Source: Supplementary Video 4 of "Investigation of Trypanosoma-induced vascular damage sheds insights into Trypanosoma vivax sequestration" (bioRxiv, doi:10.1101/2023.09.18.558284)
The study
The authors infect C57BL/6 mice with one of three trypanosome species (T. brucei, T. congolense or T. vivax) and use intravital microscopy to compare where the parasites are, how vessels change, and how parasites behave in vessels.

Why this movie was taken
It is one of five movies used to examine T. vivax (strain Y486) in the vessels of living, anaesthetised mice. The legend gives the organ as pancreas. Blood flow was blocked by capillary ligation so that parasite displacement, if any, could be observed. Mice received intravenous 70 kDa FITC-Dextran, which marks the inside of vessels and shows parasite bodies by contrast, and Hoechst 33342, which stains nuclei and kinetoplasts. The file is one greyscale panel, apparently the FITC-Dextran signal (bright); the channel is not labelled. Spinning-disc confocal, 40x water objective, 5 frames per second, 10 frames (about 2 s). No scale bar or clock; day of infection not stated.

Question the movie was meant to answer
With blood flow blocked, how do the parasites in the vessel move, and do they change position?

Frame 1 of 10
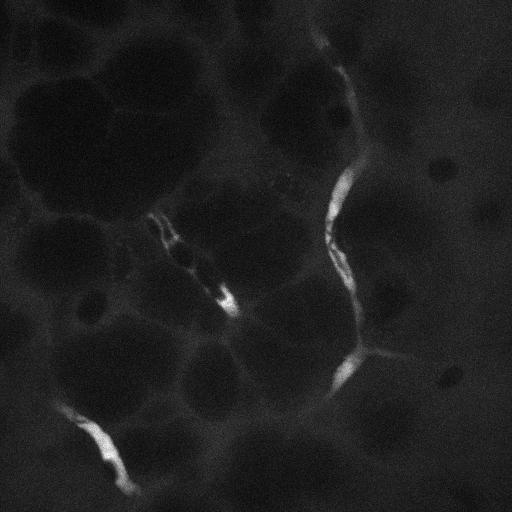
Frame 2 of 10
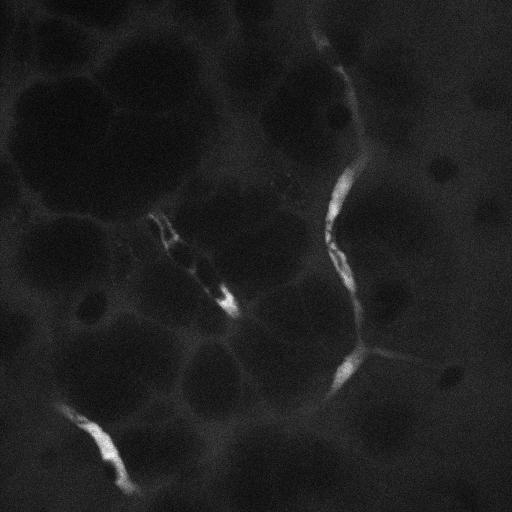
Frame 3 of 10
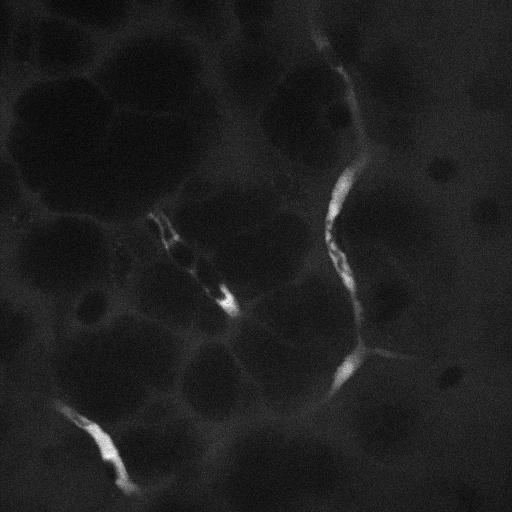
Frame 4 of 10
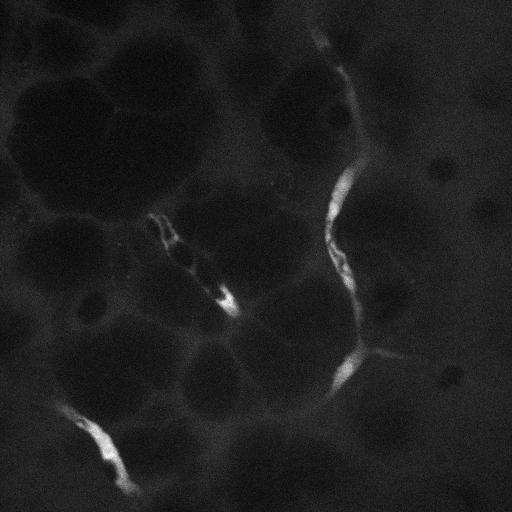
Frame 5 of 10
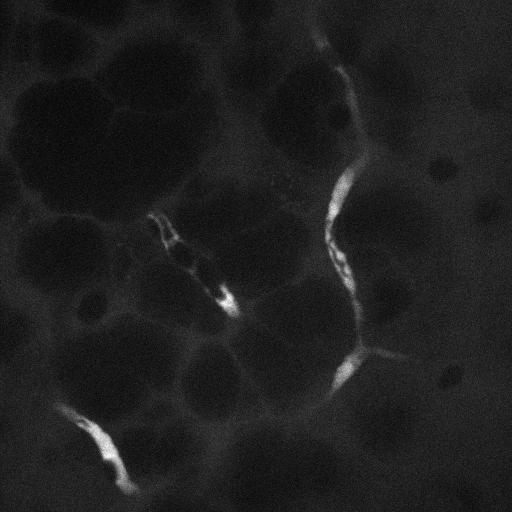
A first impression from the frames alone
A flexing slender body keeps its place, and the dark band at one end stays fixed while its other curves move. Seen: the dark strands beyond the bend change shape in almost every interval and the curves inside the bend shift in frames 9 and 10. The band at the filled segment and the occupied stretch stay put, and the packed cells nearby are still. Known: the flagellum of a free trypanosome can drive it forward, but parasites also tumble in place. Inference: one end may be held, by wall attachment, by a second body or by the narrowing. If so, this would be adhesion seen without flow to push the cell, but tumbling explains the same frames.

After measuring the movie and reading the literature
Wriggling capillary parasite stays put; anchor unproven
In one pancreatic capillary with blocked flow, one or two slender wriggling bodies, presumably trypanosomes, keep to the same short stretch for about 2 seconds with a dark band at one end in a nearly constant position, but the movie cannot show whether that end is attached.

Whether this parasite is attached cannot be tested here: the movie has no wall marker, no nuclear channel and lasts 1.8 s from first to last frame. Everything below concerns one stretch of one capillary.

The authors blocked flow in pancreatic vessels to ask whether Trypanosoma vivax then moves away. The first reader saw a slender dark body flexing in a bend while a dark band at one end stayed fixed.

The flexing is real. Frames are distinct and aligned to below 0.1 px. A 68 px stretch varies up to about 69 times noise, with plasma at noise level on both sides. The band stays within about 1 px in 10 of 10 frames.

Two facts weaken the idea of a held end. The band is not motionless, changing above noise in 2 of 9 intervals; and for six intervals the whole bend is nearly still, including a second dark crossing as fixed as the band in most frames. Motion also stops as sharply at the opposite end.

Other measurements support it, or at least fail to remove it. The band keeps its position when the bend moves in frames 8-10. I first suspected the vessel taper, but the narrowest part lies inside the moving stretch, the vessel widens beyond the band, and the band is darker than the narrower lumen next to it. In the same movie another moving zone stops where the vessel does not narrow. Something probably does cross the lumen at the band.

Upper and lower halves tend to alternate (r=-0.65 over nine intervals), so two cells are possible.

Confined beating is also visible in Videos 2, 3 and 5, three of four others; Video 1 was not resolvable. In Video 5, a dark nub at the flagellar end stays for ten frames, then fades as the flagellum swings away. It adjoins a dark cell, so this only suggests that a 2 s hold need not last.

The paper already owns the idea: the legend names beating and lack of displacement under ligation, and the text infers flagellar attachment. Figs 5J and 6A show other fields. The nearest other result scored attachment sites in T. congolense for 5 min at 20 fps. In blood films T. vivax tumbles in place, with a minimum phase of 2 s, which this movie hardly reaches.

I put 0.5 on a non-adherent cell with a resting part, 0.35 on a held end, 0.1 on a static structure and 0.05 on other causes. Longer, faster imaging with a wall label would decide. Interest is low.

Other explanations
(1) End held by the wall, probably via flagellum: 0.35. For: band position constant in 10 of 10 frames, including while the bend moves; the paper infers flagellar adhesion for most T. vivax and scores roughly 60-70% of pancreatic parasites as sequestered (read from the graph). Against: band not motionless; only 1.8 s; no wall marker. (2) Vessel narrowing, fold or static cell makes the band with no held end: 0.1. For: band quiet in 7 of 9 intervals and in a taper. Against: width tests above; its contrast changes in frames 7-9. (3) Other: 0.05. Cross-cutting: two bodies rather than one, about 0.45. For: upper and lower halves alternate (r=-0.65, only 9 intervals); 68 px is about 27-32 um if 0.40-0.47 um/px (inferred scale), long for one cell. Against: frame 10 looks continuous by eye; a least-cost dark path did not decide it. In-place tumbling is part of the favoured reading: a tumbling phase is defined as at least 2 s within 25 um, and 23% (IL 1392) or 63% (IL 2136) of T. vivax tumbled in mouse blood; Y486 was not among the figures read. Drift, compression or repeated frames as source of the motion: excluded.

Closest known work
Nearest: PMC9307270 (opened by passages), T. congolense in mice: sequestered parasites beat locally without displacing; attachment by flagellar tip, mid-body, posterior or shifting sites judged over 5 min at 20 fps and 100x; often distal flagellum. Same behaviour and a far stronger test; differs in species, organ (brain) and unblocked flow. Source preprint 10.1101/2023.09.18.558284 (opened): same movie, species and idea; no fixed-point measurement. PMC11865532 (passages): T. congolense flagellum tip on 3D endothelial vessels, in vitro. PMC6759355 (passages): T. carassii anchors by its posterior end in zebrafish vessels. PMC4752354 (passages): T. vivax tumbling in blood films, motion in place without attachment. Left as new: only the frame-by-frame description of this one stretch.

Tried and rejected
Vessel taper as cause of the fixed end: tested and mostly rejected. Drift, duplicates, saturation: not the cause. Variance mapping for a zero-motion point: none inside the active stretch; lowest at its upper margin. Centroid drift as an adhesion test: focal net -7.7 px, other zones -7.4 to +9.6 px; not discriminating since shape change moves it. Least-cost dark path for one versus two bodies: dominated by the forced start point, uninformative. Threshold tracking in Video 5 lost the thin flagellum and was not used; the nub there adjoins a dark cell, so tip attachment is itself inferred. The approximate noise model in a check gives higher background ratios (1-2.6), so a check is used for motion limits.

